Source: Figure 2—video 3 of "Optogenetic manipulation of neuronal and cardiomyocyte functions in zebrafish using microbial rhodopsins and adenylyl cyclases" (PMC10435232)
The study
The authors express light-sensitive microbial proteins in chosen cells of zebrafish larvae, shine light on those cells, and record what the animal or its heart does.

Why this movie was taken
It tests one tool, GtCCR4-MT, a Myc-tagged light-gated cation channel from the alga Guillardia theta. It is expressed, with TagCFP made as a separate protein, in hindbrain reticulospinal V2a neurons, which earlier work linked to locomotion. One 3-day-old larva (vsx2:GAL4FF; UAS-hsp70l:GtCCR4-MT-P2A-TagCFP) is held in agarose with the agarose around its tail cut away. A small hindbrain area receives 520 nm light for 100 ms (0.4 mW/mm²); a green circle marks when. Single panel, grey infrared view from a camera under the stage (recorded at 67 frames per second); no fluorescence is shown. The clock (hours:minutes:seconds) runs from about -2.0 to +3.8 s; zero is presumably light onset. No scale bar. The first frame is blocky from video compression.

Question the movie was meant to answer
Does the larva's behaviour change around the light pulse, and if so when, how and for how long?

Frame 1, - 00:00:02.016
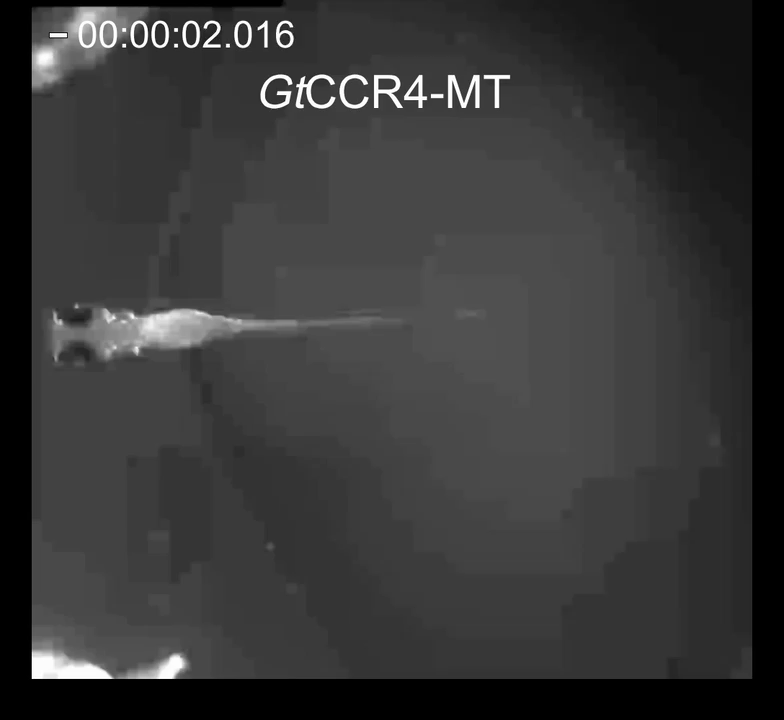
The larva is in a resting posture, with no swim under way: its tail runs almost straight back from the trunk, without the bend that one-sided muscle contraction would produce. A single frame cannot prove stillness, and compression blurs the thin tail tip, so the coming frames must confirm this baseline. The head, with its two dark eyes, and the yolk-bearing trunk are held by agarose, so any motor command should appear mainly as bending of the freed tail.

In zebrafish, reticulospinal V2a neurons are excitatory cells in the hindbrain that send axons down to the spinal cord. There they drive circuits of interneurons and motor neurons, which contract left and right axial muscles alternately and so produce tail beats. In other work, larvae of this age are mostly still and swim in infrequent episodes that can last several seconds; the short, frequent bouts of older larvae appear at 4 to 5 days (PMC7029186).

Here these neurons carry GtCCR4-MT. When 520 nm light opens the channel, cations should flow in, depolarise the cells and, if the current is large enough, make them fire. The experiment asks whether 100 ms of that drive is enough to start swimming, and whether swimming outlasts the light. The pulse is still about two seconds away, so the channels should be closed, and any movement before it would be spontaneous.

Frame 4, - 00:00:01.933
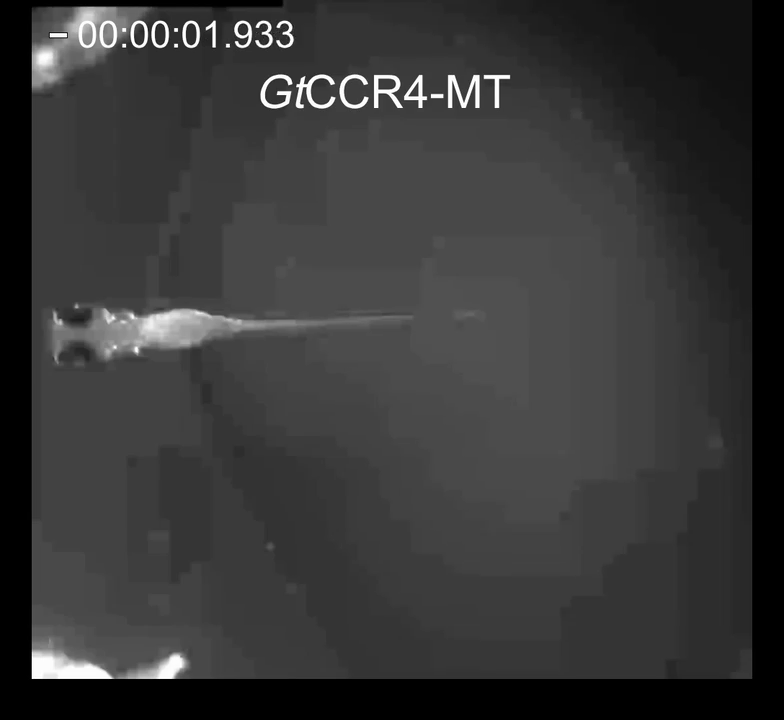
The larva stays at rest as far as these 83 ms can show: the tail holds the same nearly straight line behind the trunk, and its head and trunk do not shift. Compression still hides a stretch of tail just before the tip, so a small movement there could be missed. More of the tail becomes visible by the end only because compression eases, so this is not a muscle twitch.

The lack of a bend is informative even over so short a time. In other work, larvae of this age beat their tails at about 20 to 40 Hz when swimming (PMC7029186), so a bout under way should have carried the tail through at least one full left-right cycle here. Its absence supports the resting baseline proposed earlier. The spinal swimming circuits are therefore probably not driving rhythmic contraction, although the movie cannot show whether the V2a neurons are silent or firing too weakly to recruit them. No light marker is present, so GtCCR4-MT should still be closed.

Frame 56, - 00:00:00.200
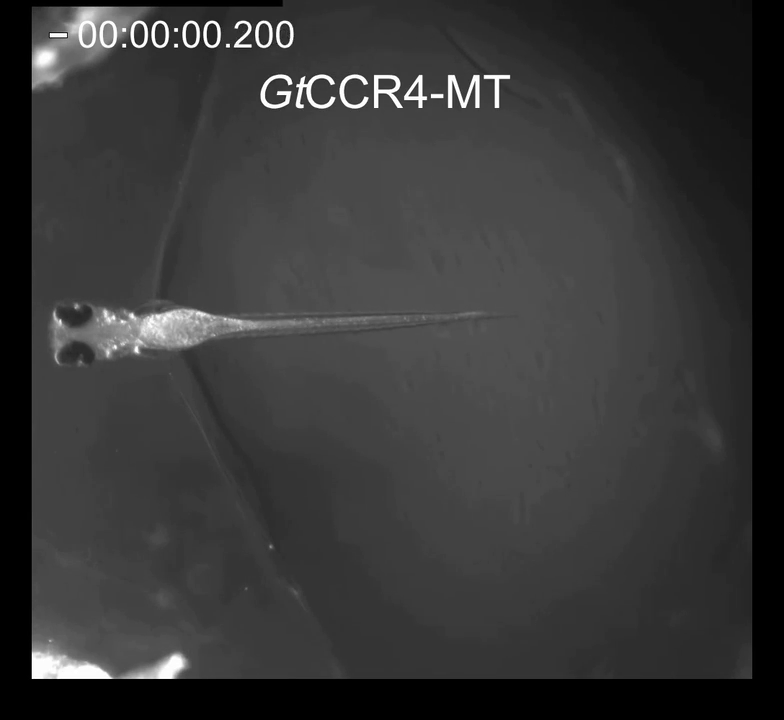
The larva is still at rest just before stimulation. Its tail keeps the same straight line, now sharp enough to follow to the tip, in every frame from about -1.57 s, when compression clears, to -0.200 s. No brief bout interrupts this rest: the tail near its tip drifts by only about a thousandth of the body length, and the blockier frames before that show no bend either.

Carrying GtCCR4-MT in the V2a neurons is therefore not making this larva swim continuously in the dark or under the infrared used for imaging. This fits a channel that stays closed without visible light: in cultured cells GtCCR4 responds best to light of about 525 nm (PMC10172181), and infrared photons should be too weak to open it. No light marker has appeared, so tail movement starting soon after onset would stand out against this quiet baseline.

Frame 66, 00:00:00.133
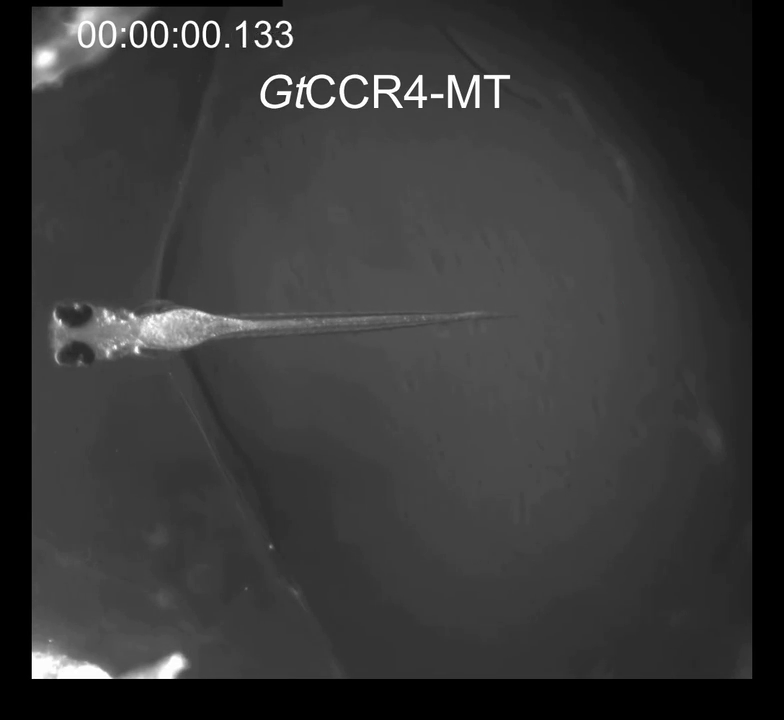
The larva has received its light pulse but has not started to swim. The light marker appears at 0.000 s, stays through 0.100 s and is gone by 0.133 s, while the tail keeps the same straight line to its tip and the trunk shows no bend.

GtCCR4-MT has presumably opened and depolarised the V2a neurons during this time, but that step is invisible here. What the movie shows is that no muscle contraction strong enough to bend the tail has yet followed. The neurons may still be below firing threshold, or may be firing without yet having recruited enough spinal interneurons and motor neurons. The drive could also simply be too weak, which only later frames can tell.

The delay argues against a fast startle: in other work, Mauthner-type escapes begin within roughly 5 to 15 ms of an abrupt stimulus and bend the body strongly. It is also already longer than usual for direct drive of these cells, since 100 ms pulses to another channelrhodopsin, ChRWR, in reticulospinal V2a neurons of same-age larvae moved the tail after about 0.056 s on average (PMC10435233). If swimming starts now, it would begin after the light has ended.

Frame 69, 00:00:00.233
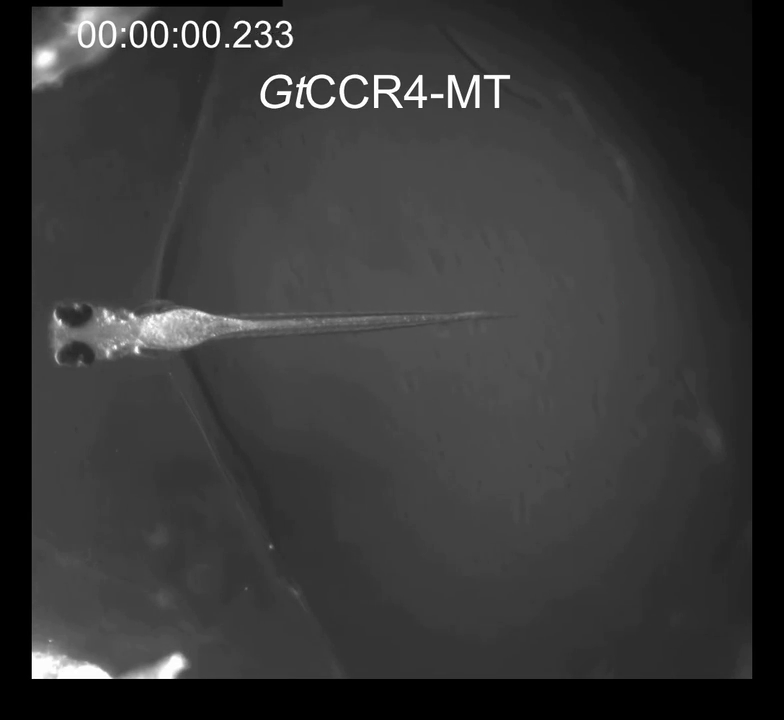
The larva still has not swum, about 100 ms after the light marker disappeared: from 0.133 to 0.233 s its tail stays straight to the tip and the trunk shows no bend. With a frame every 33 ms, a very small or brief twitch could be missed, but a sustained bout would show.

Any response must now have a latency above 0.233 s. GtCCR4-MT has probably largely closed by this time, since many channelrhodopsins close within tens of milliseconds of darkness. Direct light-driven current is therefore unlikely to sustain the V2a neurons now. Later swimming would need activity that outlasts the light, perhaps excitation still building in hindbrain and spinal circuits. Otherwise, the pulse was below threshold in this trial.

A long delay would also make other causes harder to exclude, such as a visual response to the flash, if 3-day eyes support one, or a spontaneous bout.

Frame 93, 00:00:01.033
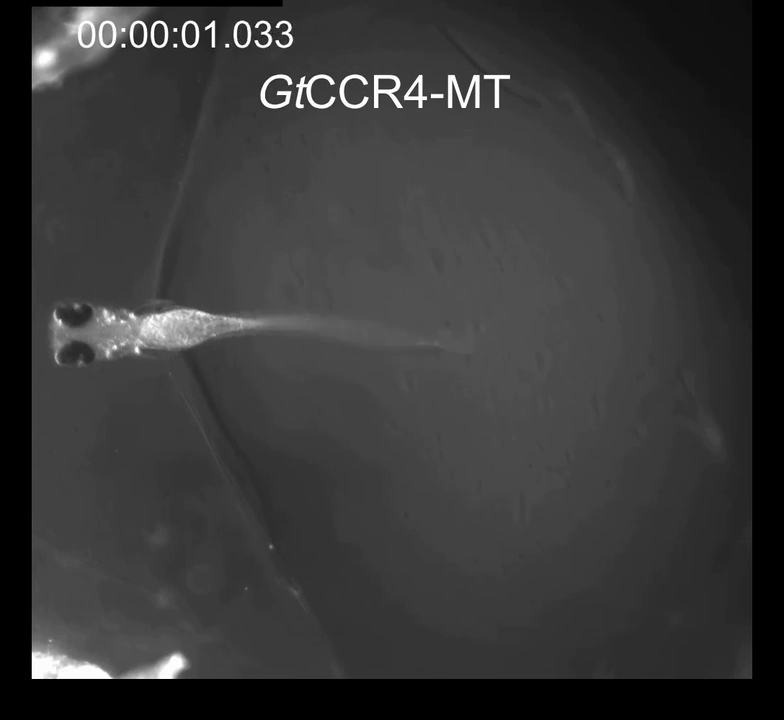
The larva is now swimming, so its spinal circuits have gone from rest to driving the axial muscles rhythmically. The tail stays essentially straight through 0.766 s. At 0.800 s it bows gently to one side at mid-length while its tip swings to the other, and in the frames that follow the bends change side. The first bend is shallow, unlike the strong body bend of a startle. By 1.000 s the tail makes a deeper S shape with its tip trailing back across, which suggests that contraction on opposite sides passes down the body as a wave, as in swimming, rather than as a single twitch. Samples 33 ms apart are too sparse to count these beats directly.

The latency is therefore just under 0.8 s from light onset and about 0.7 s after the light ends. In cultured cells GtCCR4 closes with a time constant of 30 to 40 ms (PMC10172181), so channel current is probably long gone and the start most likely needs activity that outlasts it. In frog tadpoles, reticulospinal neurons can stay depolarised for nearly 1 s after a brief touch, summing excitation until they fire and swimming begins (PMC6292811); a similar build-up is possible here. This weakens the below-threshold explanation, but at this latency one trial cannot exclude a visual or spontaneous bout.

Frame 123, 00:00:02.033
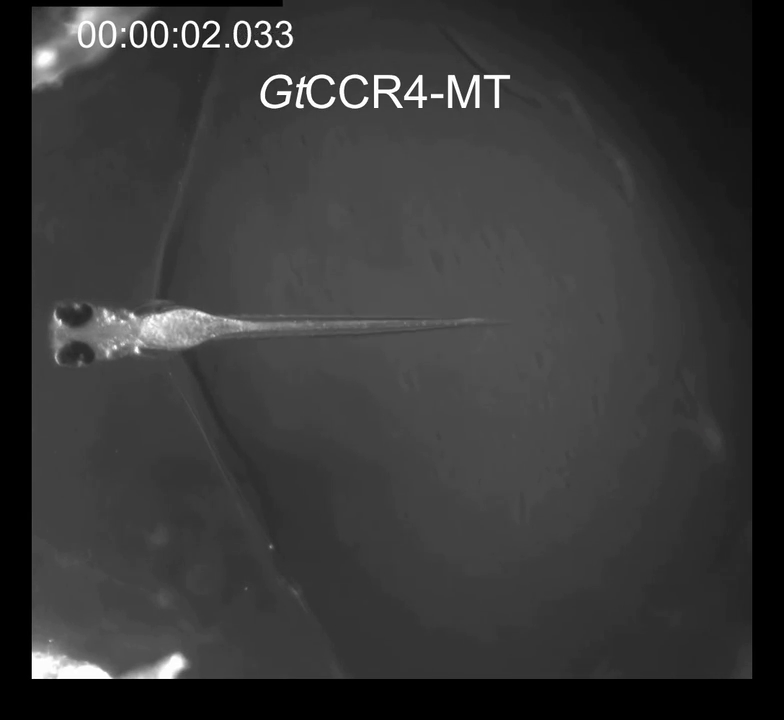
The larva has just stopped swimming, so its spinal circuits have stopped producing visible tail beats. The tail is in motion in every frame from 1.033 to 1.933 s, so this is one unbroken bout that began near 0.8 s. It lasts about 1.2 s, roughly twelve times the light pulse. If the bending wave runs from trunk to tail, as in normal swimming, the sampled positions fit about 21 beats per second, within the 20 to 40 Hz known for this age (PMC7029186), or about two dozen cycles in all.

The size of the mid-tail bends changes little during the bout, and then the rhythm ends abruptly. At 1.933 s the tail still sweeps, by 1.966 s it is sharp with only a shallow bend the opposite way, and at 2.000 and 2.033 s it is nearly straight. Its tip still lies to one side of the resting line, by about 2% of body length at 2.000 s and 1.5% at 2.033 s, so the tail is still settling after the beats have ended.

The long rhythm supports network activity that outlasts the channel current. In other work, however, spontaneous episodes at 3 days can last several seconds (PMC7029186), so duration alone does not prove a light-driven response. Excitation may have run down, or inhibition may have ended the bout; the abrupt stop fits either, and the movie cannot distinguish them.

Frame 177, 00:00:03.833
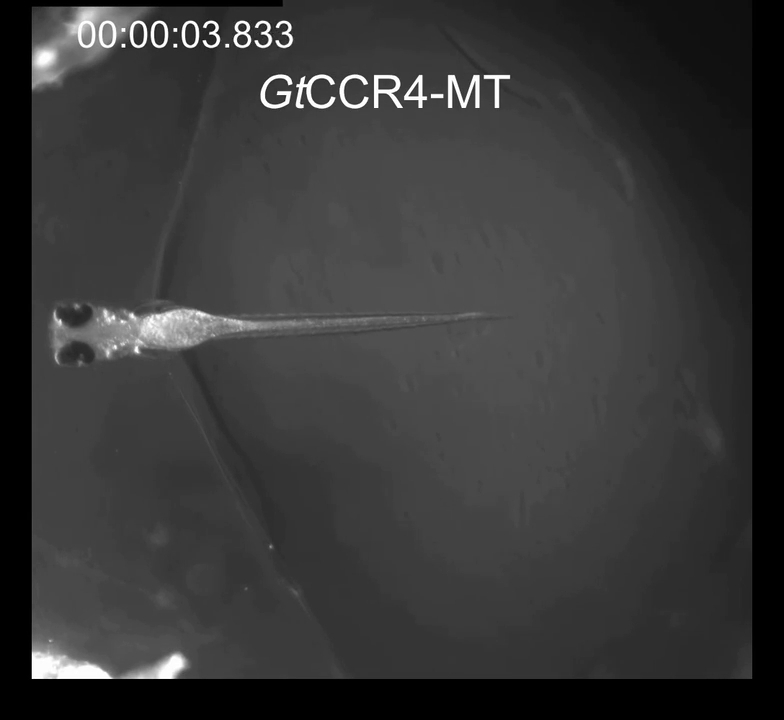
The larva is at rest again, and its spinal circuits drive no further visible tail beats: no frame from 2.033 to 3.833 s shows one. The stop at about 2.0 s therefore ended the only bout in the recording. The tail then glides back smoothly, without overshoot, bringing its tip close to the pre-light line by about 2.2 s and to within about 0.3% of body length by the end. This looks like passive settling of a body damped by water, perhaps with a little muscle tone fading on one side. It leaves no sign of lasting one-sided contraction.

Overall, the larva was still before the pulse, began swimming at about 0.8 s, stopped near 2.0 s and returned to its original posture. This fits brief V2a excitation triggering a delayed, self-limiting network response, without lasting drive from GtCCR4-MT. Proving that the light caused it would need repeated trials and siblings lacking the channel.

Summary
In zebrafish, hindbrain reticulospinal V2a neurons excite spinal circuits, which contract left and right axial muscles alternately to beat the tail. Here these neurons carry GtCCR4-MT, so 520 nm light should let in cations and depolarise them. Neither channel current nor firing is visible; tail movement is the only readout.

The larva rested with a straight tail throughout the two seconds before the pulse, although compression hides small movements before about -1.57 s. The light marker appeared once, from 0.000 to 0.100 s. The tail stayed essentially straight during the pulse and through 0.766 s. At 0.800 s it bent gently, and it then beat from side to side in every frame until 1.933 s, with S shapes expected of a travelling wave of contraction. The rhythm fits about 21 beats per second if the wave runs from trunk to tail. Beating ended abruptly by 2.0 s. The tail glided back close to its original line by about 2.2 s and stayed still to 3.833 s. Brief V2a excitation probably triggered, after a delay, network activity that outlasted the channel current and then ended without any further light.

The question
Yes, behaviour changes: the larva goes from rest to swimming after the pulse, then returns to rest. Swimming starts between 0.766 and 0.800 s after light onset, about 0.7 s after the light ends. It continues as one unbroken bout of about 1.2 s and stops near 2.0 s. The straight tail at -0.200 and 0.766 s, the first bend at 0.800 s, the last sweep at 1.933 s, and the return to rest at 2.000 to 3.833 s show this.

The movie answers clearly that behaviour changes, what form it takes, when and for how long. It does not prove cause: one trial without a channel-free control cannot exclude a visual response or spontaneous swimming. In a companion study, channel-free sibling larvae of the same age moved in about 15% of trials with a longer, 1 s pulse of 520 nm light (PMC10435233), so chance or visual responses are uncommon but real.

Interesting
1. The larva waits almost 0.8 s before swimming. Another channelrhodopsin in these neurons started swimming after about 0.056 s on average (PMC10435233), and in this study a larva carrying CrChR2[T159C] is already bending at 0.066 s. A larva carrying the related GtCCR4-3.0-EYFP starts only at 2.300 s. Excitation may build slowly to threshold, as in tadpole reticulospinal neurons (PMC6292811), or the bout may be visual or spontaneous. I am confident of the delay, unsure of its cause. Recording spinal motor nerves while varying pulse strength, and testing channel-free siblings and eyeless larvae, would separate these.

2. The larva swims for about 1.2 s and then stops within about 67 ms, though the size of its mid-tail bends had changed little. Recurrent excitation could sustain the bout, and active inhibition could end it. Slow channel closure is an unlikely explanation, because GtCCR4 closes with a time constant of 30 to 40 ms in cultured cells (PMC10172181), but it was not measured for this version in these neurons. Spontaneous episodes at this age can also last seconds (PMC7029186). Measuring channel closure, imaging calcium in V2a neurons and silencing stop-related neurons would test this.

3. After the last beat, the larva's tail glides back to its resting line over about 0.2 s without overshoot. This could be passive settling damped by water, or muscle tone fading on one side. I am confident of the movement and lean towards passive settling. Muscle or motor nerve recordings from both sides during the glide would tell.

